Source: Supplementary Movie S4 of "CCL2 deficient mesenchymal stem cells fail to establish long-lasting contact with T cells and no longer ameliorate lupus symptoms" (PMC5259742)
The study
The authors culture MSCs from mouse bone marrow with splenic T cells from lupus-prone MRL.Fas lpr mice, film the two cell types together, and test whether chemokine signalling affects how T cells move and behave around MSCs.

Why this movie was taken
It is the drug-treated condition in a migration assay. Unstained control MSCs (Ccl2+/+, from C57BL/6 mice) were seeded in the left chamber of a culture insert and T cells in the right chamber; the insert was removed after 3 h of preincubation, leaving a gap between them. The T cells had been pretreated for 1 h with RS102895 (30 µg/ml), an antagonist of the chemokine receptor CCR2. Single phase-contrast view, no fluorescent markers, 10x objective, 37 °C. One image every 2 min for 6 h. A yellow scale bar is at lower left, but its label is hard to read; the printed clock appears to stay at zero.

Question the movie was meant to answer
How do T cells move relative to control MSCs when their CCR2 is blocked?

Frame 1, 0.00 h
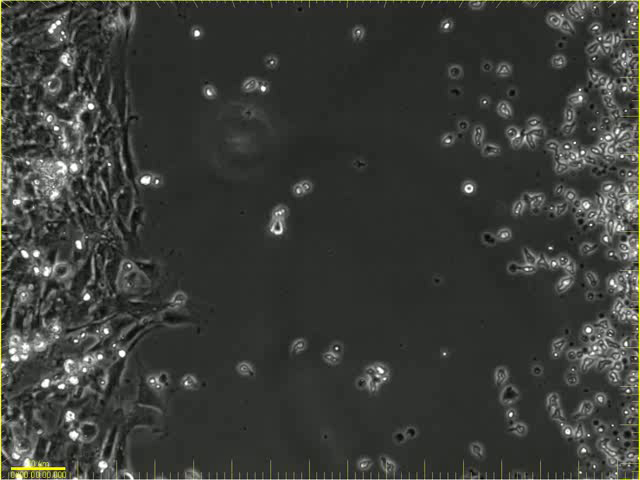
Two cell populations face each other across a cell-poor gap left by the insert. The MSCs are adherent stromal cells that, in other work, secrete chemokines including CCL2. T cells carrying its receptor, CCR2, can sense such a signal through G-protein signalling, polarise their actin and crawl toward the source. Drawing T cells close matters because many of the factors MSCs use to suppress them act best at short range. Here the MSCs can make CCL2, but RS102895 should keep the T cells from reading it through CCR2, so the test is whether they still cross toward the MSCs; the chemokine itself is invisible in phase contrast.

At the start, the MSCs form a dense, overlapping sheet of elongated cells, many aligned along the old insert wall, and a few already extend broad processes into the open space. The T cells remain concentrated on their own side, singly and in clusters. Many are elongated or teardrop-shaped rather than round, which suggests that they are attached and able to polarise despite the drug, though one frame cannot show movement. The few cells in the gap probably strayed or washed there when the insert was lifted. Bright round cells on the MSC sheet could be loosely attached or dying MSCs, or stray T cells, so they are not evidence of recruitment.

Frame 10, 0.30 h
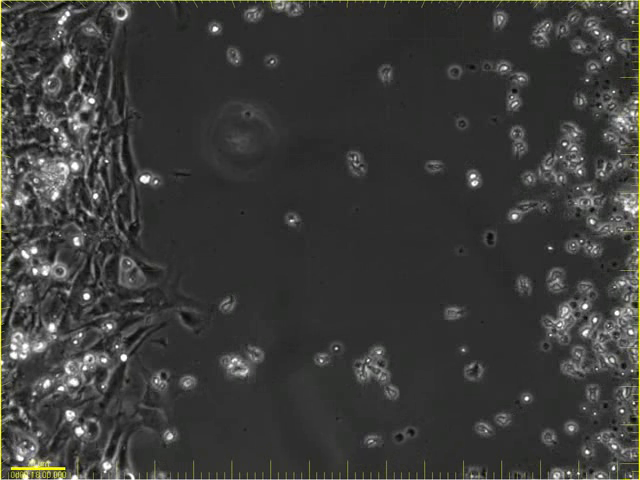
The T cells are crawling actively despite CCR2 blockade, but without a shared heading. Over 18 min they change shape and reshuffle their clusters, while dark, probably dead cells among them stay put, so medium flow is not carrying them. In the gap, one bright cluster travels several cell lengths along the MSC front and slightly toward it, whereas another cell drifts back toward the T-cell side. A few cells venture out from the T-cell edge, but there is no collective advance. RS102895 therefore spares the actin machinery for fast amoeboid crawling. The wandering fits lost CCL2 guidance, though this early a gradient may simply not have formed. The gap cells I called strays are motile, so some may have crawled there.

One rounded cell at the T-cell edge elongates and splits into two by about 12 min, a likely division showing that some cells still proliferate. The MSC sheet hardly moves, as expected for slow, firmly adherent stromal cells.

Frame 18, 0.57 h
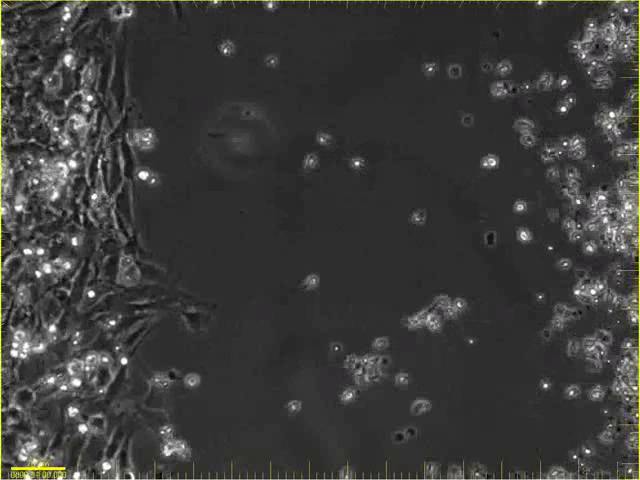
T cells can reach the MSCs with CCR2 blocked, but their paths still lack a common direction. The bright cluster near the MSC front continues along and toward it, reaching the lower MSC border by about 0.57 h. A second small group crosses the nearby gap and is against the upper MSC edge by 0.53 h. Over the same period, a single T cell that began beside an MSC process crawls several cell lengths away. Random crawling from a short distance could produce these contacts; so could another cue, such as CXCL12 acting through CXCR4, or incomplete blockade.

T cells also gather with one another. A few leave their edge around 0.43 h and join gap cells in a growing clump, while much of the loose fringe behind them condenses into denser groups. Activated T cells often cluster through integrins such as LFA-1, probably the adhesion at work here. Mutual contact therefore competes with crossing, and most T cells remain on their own side.

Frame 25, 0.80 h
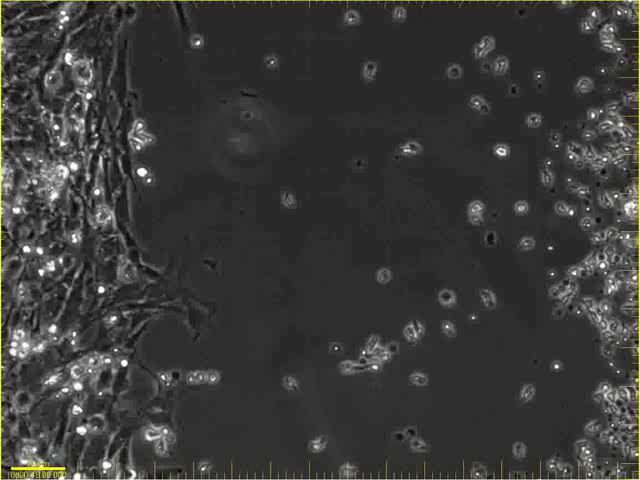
The T cells' adhesions to one another prove short-lived, while those that have reached the MSCs stay. One of the two clumps in the gap breaks into single crawling cells within about 4 min; some merge with the neighbouring clump, which then loses members too. The clustering I described earlier was therefore brief, as expected if integrin bonds form and release while each cell keeps crawling.

Released cells still show no shared heading. One crawls away from the MSCs until at least 0.67 h, another moves toward them and then along their front, and a third edges toward an MSC process. More cells wander the upper gap, but the dense T-cell edge does not advance.

The group at the upper MSC border has held its place since 0.53 h, changing from compact to lobed, and the lower group also remains. MSC adhesion molecules such as ICAM-1 or VCAM-1 could hold them without CCR2. Near the lower border, one cell becomes a row of three, probably by neighbours joining, though division is possible.

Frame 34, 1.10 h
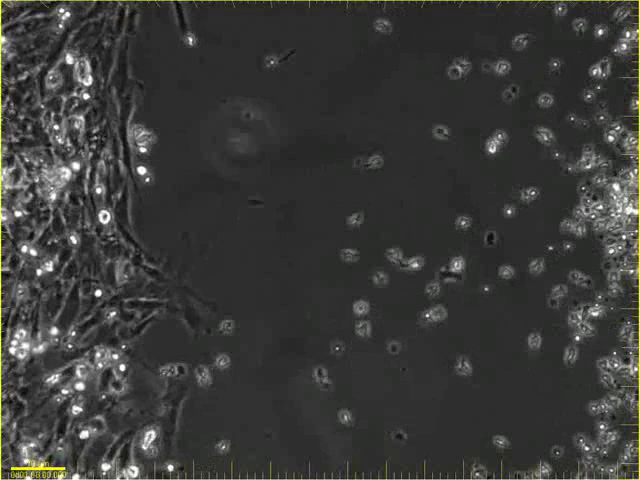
The T cells still wander without a shared heading; what separates them is how long they stay where they arrive. The cell that was mid-gap opposite the upper MSC front crawls several cell lengths away from the MSCs. Another starts toward them, then turns to run parallel to the front. Cells from the second clump, now also dispersed, appear to move along the gap and then back toward the T-cell side. Such turning fits persistent random crawling rather than chemotaxis.

One cell does cross to the lower MSC border, joining the row there by about 1.00 h. The row then loosens and a cell, probably one of its members, moves to the nearby MSC process. This supports joining over division as the row's origin and shows that local contact need not stop crawling. Both bound groups persist, the lower becoming more compact against the sheet.

Behind them, the T-cell edge pulls in rather than advancing: its lower bulge breaks up while neighbours condense into a dense central mass, probably through renewed integrin adhesion.

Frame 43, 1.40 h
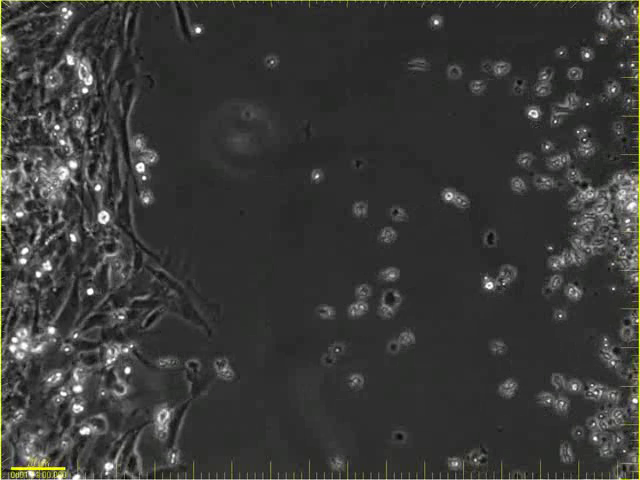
T cell contact with the MSCs now proves reversible, so my 0.80 h note that cells reaching the MSCs stay was too strong. The cell beside the long MSC process leaves and crawls steadily away for about 18 min, covering roughly 200 µm at about 12 µm/min, and another near the lower border also heads out into the gap. At the upper border, two cells of the attached group move out together while a third stays; they are several cell lengths away by 1.27 h, but a similar pair is back beside the border by 1.30 h and cells spread along it by 1.40 h.

Such departures fit cells that crawl without reading a CCL2 source and are only weakly held by integrins. The return is harder to explain as crawling: if these are the same two cells, they cover about 70 µm in 2 min, about three times the speed of the departing cell. A stretched membrane tether to the group may have pulled them back, though this is a guess. Some cells do remain at the lower process, whose MSC reaches slightly farther into the gap.

The central T-cell mass loosens from about 1.27 h, then re-condenses by 1.40 h without a clear advance, again suggesting that its adhesions turn over continually.

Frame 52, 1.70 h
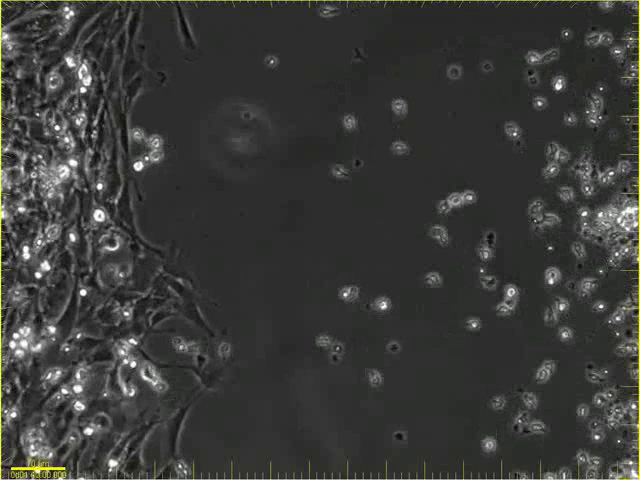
The T cells leave their dense mass, but they spread out rather than migrate to the MSCs. The central mass shrinks to a tight core as neighbours disperse into the near side of the gap, so the re-condensation at 1.40 h was another passing state. Cells farther out mostly travel along the gap: several opposite the upper MSC front join briefly around 1.50 h, then separate and crawl parallel to it, and the lower cluster also breaks up. The space next to the MSCs stays almost empty. Spread down a density difference needs no chemokine, so motile cells that cannot read CCL2 could produce this pattern.

One rounded T cell barely moves while crawling partners attach and leave, making a row of three at 1.53 h, a pair by 1.60 h and three again at 1.70 h, which favours brief adhesion over division.

At the upper MSC border the group compacts, then loosens outward by 1.67 h without leaving. T cells also stay on the lower process as its MSC reshapes beneath them, so local adhesion probably retains cells that attraction did not gather.

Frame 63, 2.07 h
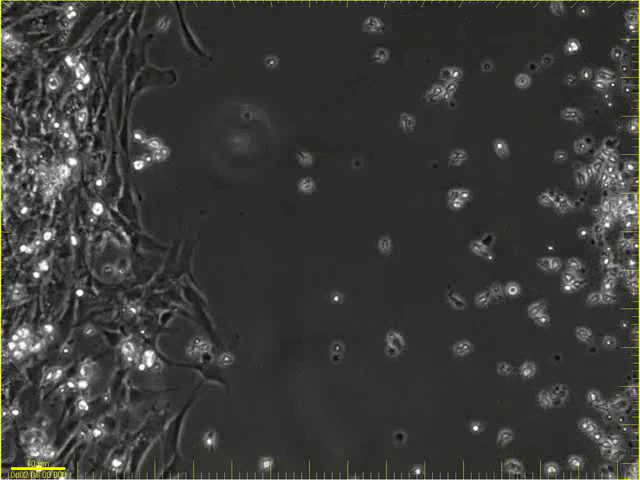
The T cells keep their motility under CCR2 blockade but not a sustained heading toward the MSCs. One cell crawls down the upper gap toward them, joins a stationary bright cell around 1.83 h, then leaves it by 1.93 h and turns to travel along the gap. If an attractant gradient reached it, it did not hold course, as expected with CCL2 sensing blocked, though its turn alone cannot exclude other cues. A second cell edges closer by 2.07 h, and another sits against the uppermost MSC border.

The dispersal at 1.70 h partly reverses: cells regather into a broader mass behind the gap. At 1.93 h, several line up from that mass to a rounded cell that barely moves, but the file breaks into small groups by 2.00 h. It was probably brief adhesion around a fixed partner, not a migrating stream. Mitotic rounding may supply some of these fixed partners: the rounded cell that held a row at 1.70 h becomes two bodies beside its partner by 1.90 h, with no newcomer seen joining, so it probably divided.

The upper border group stays attached, and T cells remain on the lower process. A nearby MSC slowly pushes a blunt protrusion into the gap, so MSCs also change the local contact surface.

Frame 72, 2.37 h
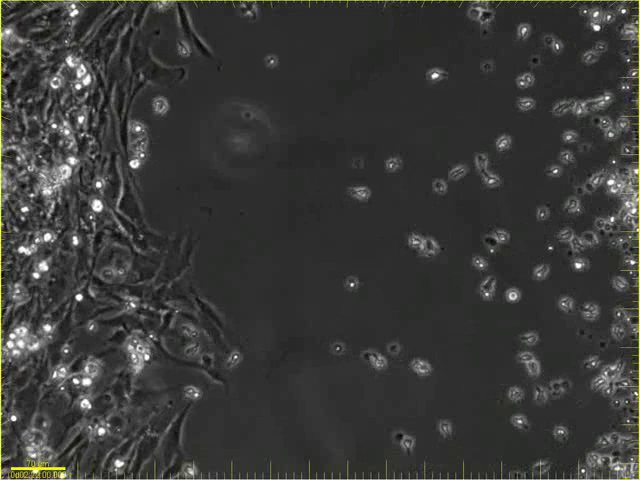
One T cell now holds a heading toward the MSCs, so CCR2 blockade does not rule out sustained runs like the one I said was missing at 2.07 h. It crosses the upper gap steadily until about 2.37 h, nearing the uppermost MSC processes. Another receptor, incomplete blockade or chance persistence could explain it.

It remains an exception: the two cells opposite the middle of the MSC front end up farther away, and a cell from near the lower border seems to crawl up the gap, then away. The T-cell mass loosens without advancing as another file forms and breaks up by 2.27 h.

At the MSC border, one T cell moves along the lower edge and settles there from about 2.20 h. Another apparently separates from the upper group but stays nearby, while the rest compact against the sheet. Local adhesion probably slows them. Near the T-cell side, a rounded, stationary cell becomes two-lobed by 2.33 h, perhaps dividing, though a partner may have joined.

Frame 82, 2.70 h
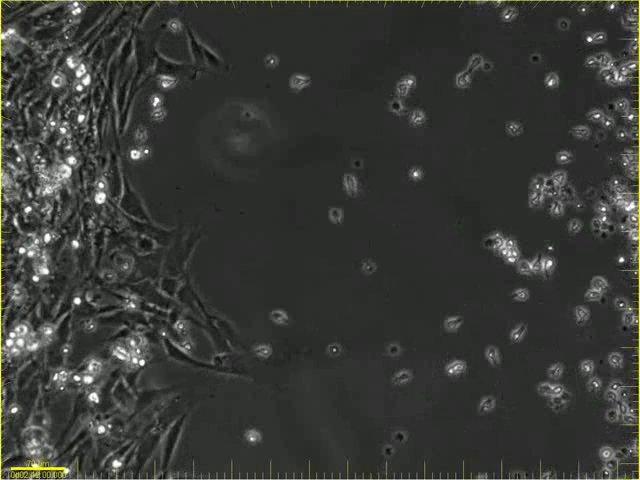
A few more T cells now make sustained runs toward the MSCs, so the exception at 2.37 h has company, although the population still does not advance. A bright cell crosses much of the upper gap, moving faster after about 2.47 h, and another passes a stationary cell on its way toward the lower front by 2.70 h. Another receptor, incomplete blockade or persistent random crawling could explain these runs.

Contact still does not ensure retention: the cell I described as settled at the lower border crawls out into the gap after about 2.47 h, so its stop was temporary. The upper group instead loosens into a string along the border, while its neighbour stays on a nearby MSC process. The lower MSC extends its protrusion, probably by actin-driven spreading.

Behind the gap, T cells condense into a cluster distinct from the mass by 2.53 h, then loosen as a second clump assembles, again suggesting rapid adhesion turnover. The rounded cell that anchored the file at 1.93 h has stayed in place while partners came and went; it elongates at 2.47 h with no cell visibly joining it and is two bright bodies by 2.53 h. It was therefore probably rounded for division, and crawling T cells had been attaching to a mitotic neighbour.

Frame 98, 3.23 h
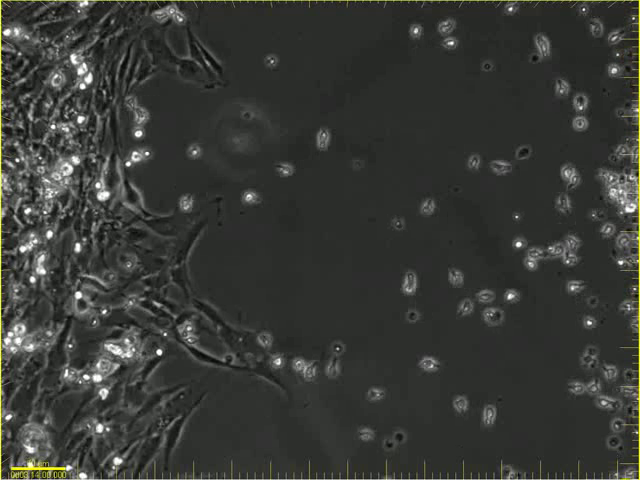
More T cells now reach the space beside the MSCs, so it is no longer nearly empty as at 1.70 h. Several from the upper gap crawl toward the middle of the front between 2.80 and 2.97 h. One then stops a few cell lengths short, and another lies against the front processes by 3.23 h. Others remain farther out or travel along the gap. Random crawling could supply these arrivals, but so could another receptor, incomplete blockade or fading of the drug, if it was not kept in the medium.

Near the lower process, T cells come up from the gap after about 3.07 h and line up at its tip, which the MSC has meanwhile pushed farther out. That extension probably helps bring cells within reach, and integrin adhesion could hold them. The upper string also stays attached.

Behind the gap, the two clumps break up or merge into the mass, a new one forms by 3.07 h, and a loose file drifts along the gap. The population behind them has thinned rather than advanced: T cells now cover only about half as much of their edge zone as at 0 h, and the dense margin has drawn back by roughly 50 µm. The middle of the gap has not gained cells to match, so most of those lost probably left the field on their own side, packed together or died.

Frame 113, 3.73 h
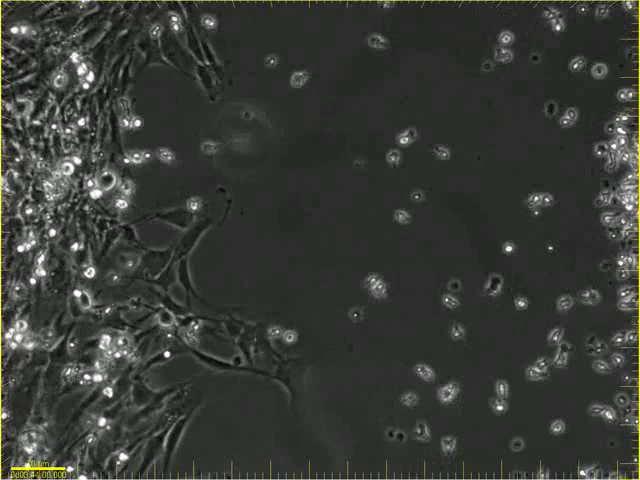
T cell arrivals at the MSCs continue, but departures largely cancel them, so CCR2-blocked cells exchange with the border more than they accumulate there. Most of the row I suggested integrins could hold at the lower process tip is back in the gap by 3.33 h and crawls farther off, so that group was mainly passing through; a pair remains on the process. At the middle front, two or three cells gather on the MSC processes by 3.40 h. One remains at 3.73 h, while others appear to leave after about 3.57 h and crawl along the front. In the upper gap, one cell crosses to the uppermost processes and another follows, so individual persistent runs also continue.

Behind the gap, the clump disperses by 3.33 h and a smaller one forms and loosens between 3.57 and 3.67 h, without a collective advance.

At the sheet edge an MSC divides. The spread cell draws in and rounds up by 3.30 h, elongates by 3.67 h and splits at 3.70 h into two blebbing bodies; because it contracted from a flat, attached shape, these are its daughters rather than arriving T cells. A neighbouring MSC has rounded in the same way by about 3.50 h and is still round at 3.73 h. The stromal cells therefore keep cycling beside the T cells.

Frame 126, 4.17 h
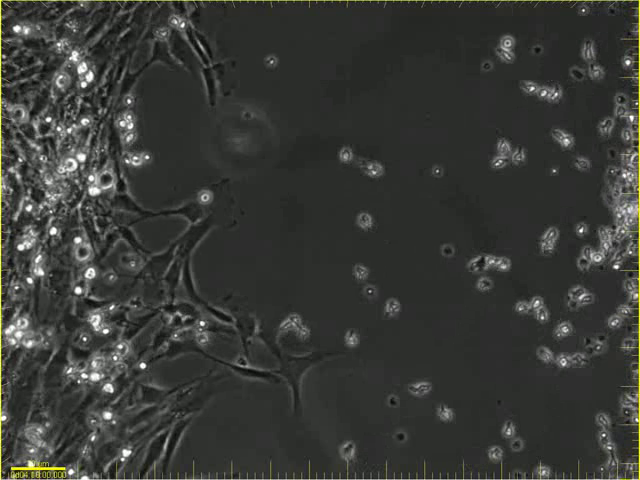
The T cells keep making and reversing approaches to the MSCs, and the gap beside the upper front empties again. The cell following another toward the uppermost processes turns down the gap after about 3.80 h, then moves away from the MSCs and briefly joins a second cell near 4.03 h. The leader leaves view past the top edge after 3.87 h, so its fate is unknown. Such turns fit persistent random crawling without CCL2 guidance. Retention still occurs: a middle-front cell crawls along the sheet and appears to join the upper border group soon after 3.93 h, and a round cell stays on its MSC process.

The lower MSC changes faster than before: a new thin process pushes into the gap from about 3.93 h, probably by actin-driven protrusion. The T cell pair there stays, and another cell wanders close to the new tip, so MSC spreading creates contact surface without attraction. At the sheet edge, the two daughters of the 3.70 h division flatten from about 3.87 h and rejoin the border as spread MSCs. Their neighbour is still round, and another MSC deeper in the sheet has rounded by 3.93 h, probably also for division.

Behind the gap, T cells repeatedly form and break short rows, some around a stationary dark cell, but the population does not advance.

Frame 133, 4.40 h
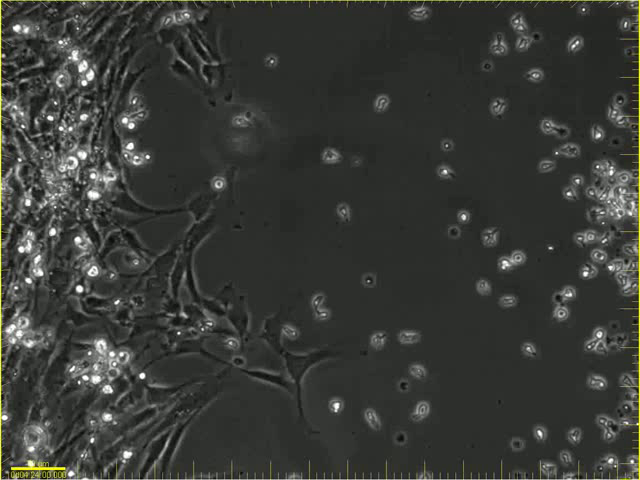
A sustained run toward the MSCs appears again, but the cells around it go different ways, so CCR2-blocked T cells still show individual persistence rather than a shared heading. A cell opposite the middle front crawls about ten cell lengths through the upper gap, fastest around 4.27 to 4.33 h, and nears the uppermost process tips by 4.40 h. Of two neighbours, one edges toward the MSCs while the other moves away.

The lower MSC keeps its thin process extended without recruiting cells. The T cell that wandered near its tip crawls steadily away, and the group I called a resident pair splits from about 4.27 h: one cell stays while a two-lobed body, probably two cells, moves off. Another approaches from below but rounds up short of contact by 4.33 h. The upper border group stays, so retention remains local and variable, probably integrin-based.

The two rounded MSCs now divide within minutes of each other. The one deeper in the sheet splits into two blebbing bodies by 4.33 h; the one near the edge elongates by 4.30 h and is two by 4.40 h. New daughters, and not only spreading cells, therefore add to the stromal side.

Behind the gap, a clump formed by 4.27 h stretches into a file and breaks up by 4.40 h, again showing brief adhesion.

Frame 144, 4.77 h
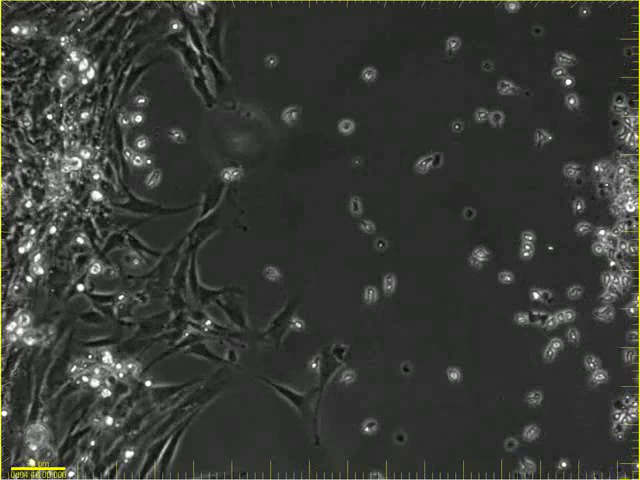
T cells still make individual runs toward the MSCs, and one now joins the border, but the population does not follow. The runner that neared the uppermost tips crawls past them and merges with the upper border group by 4.53 h. That group loosens into a string, and by 4.77 h one cell lies off the border, so exchange continues. Of the runner's neighbours, one rounds up and stops by 4.60 h; the other's path becomes uncertain after a brief contact, from which one cell heads for the MSCs after 4.63 h. Another crosses about nine cell lengths toward them, apparently towing a dark, probably dead cell, which shows how strongly T cells can pull under RS102895.

The lower MSC now migrates: its tail pulls away from the sheet after about 4.60 h while its thin process broadens and turns upward, probably actin-driven advance with myosin-driven rear retraction. T cells gather along its lower process from 4.53 h, then shift or leave.

Behind the gap, files keep forming and breaking.

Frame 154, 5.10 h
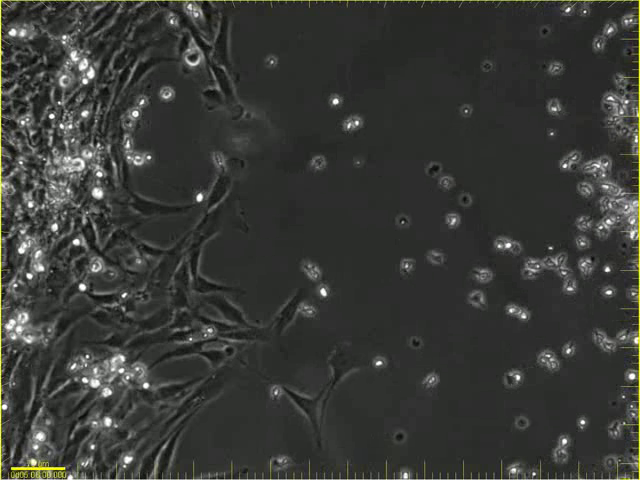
The T cells still exchange with the MSCs rather than advance together, and one that stopped in the upper gap now appears to divide. It was the neighbour that rounded up by 4.60 h; it stays round until 4.87 h, then becomes two-lobed by 4.93 h and remains so, with no partner seen approaching. Its stop was therefore probably mitotic rounding, not arrest by a cue.

The towing T cell releases its dark cargo by 4.87 h. The cargo then stays put, which supports pulling by the T cell rather than flow. One cell crawls up along the MSC front and then away, while others gather at the tip of a middle MSC protrusion by 5.10 h. The upper border string holds, but one cell rounds up just off it.

The lower MSC draws in its tail and extends a process almost to a rounded T cell. Another T cell appears to crawl off this MSC's body and return to its tail, so contact remains reversible. Behind the gap, clumps again loosen and re-form.

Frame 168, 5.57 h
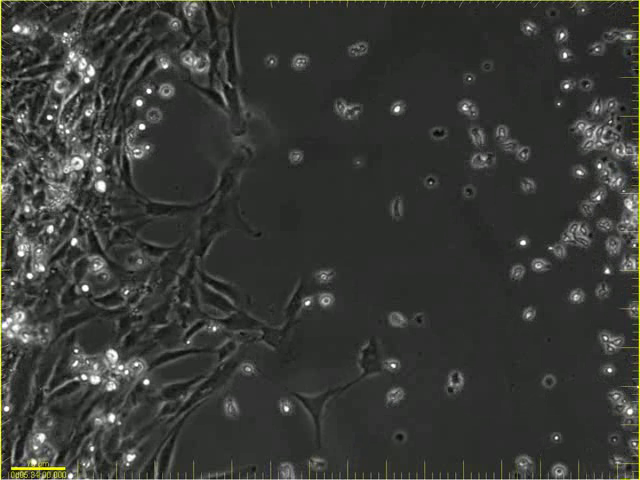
The upper border group now gains cells, because T cells already in contact with MSCs move between them. Those at the middle MSC's tip leave by 5.27 h and cross the small bay in the sheet; one reaches the uppermost process by about 5.40 h, and at least one other probably joins the border group by 5.57 h. MSC surfaces therefore act as short-lived stops, probably through weak integrin adhesion. The middle and uppermost MSCs meanwhile extend processes that almost meet, closing off the bay.

In the upper gap, the two-lobed cell and two neighbours gather by 5.27 h, then separate into four by 5.40 h. That count supports the division suggested at 5.10 h. They head different ways: one crawls toward the MSCs, another away, as expected without a shared cue.

The lower MSC pulls in its tail and broadens its front against the rounded T cell. Behind the gap, T cells cluster around a dark, probably dead body by 5.40 h, then disperse; the dense edge does not advance.

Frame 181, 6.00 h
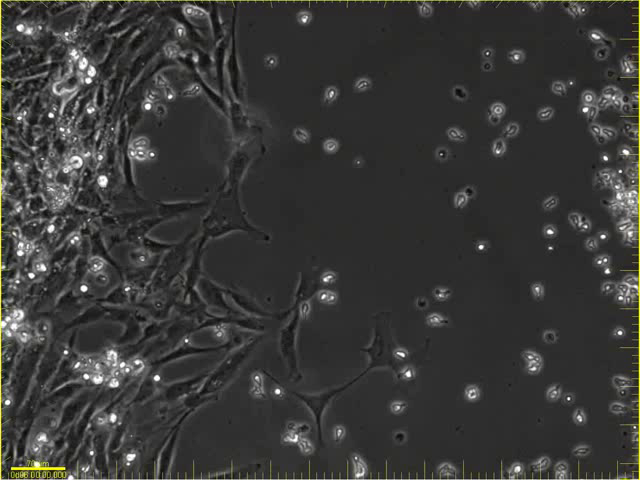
After six hours the T cells remain motile but have not advanced together, and MSC spreading now changes where contacts can last. The middle and uppermost MSC processes appear to meet by 6.00 h, closing the bay around the upper border group. Its cells regroup into two clusters, one compact against the sheet, so this barrier may now hinder their exchange with the gap.

Lower down, another MSC pushes a process along the front from about 5.70 h, probably by actin-driven protrusion, while a T cell pair stays at its other end. Several T cells clump beside the migrating MSC's tail by 5.80 h and remain nearby; adhesion to each other could hold them as much as the MSC does.

In the upper gap, cells approach one another and turn a few cell lengths short of the front. Behind it, a file forms at 5.63 h and breaks up by 5.70 h. The T-cell edge ends thinner than it began, covering about half the area it did at 0 h, while the part of the gap nearest it holds about as many cells as at the start. Gap cells crawl at about 5 µm/min yet show no net drift toward the MSCs, if anything a slight one away. This fits crawling without CCL2 guidance, but an untreated comparison is needed to credit CCR2 blockade.

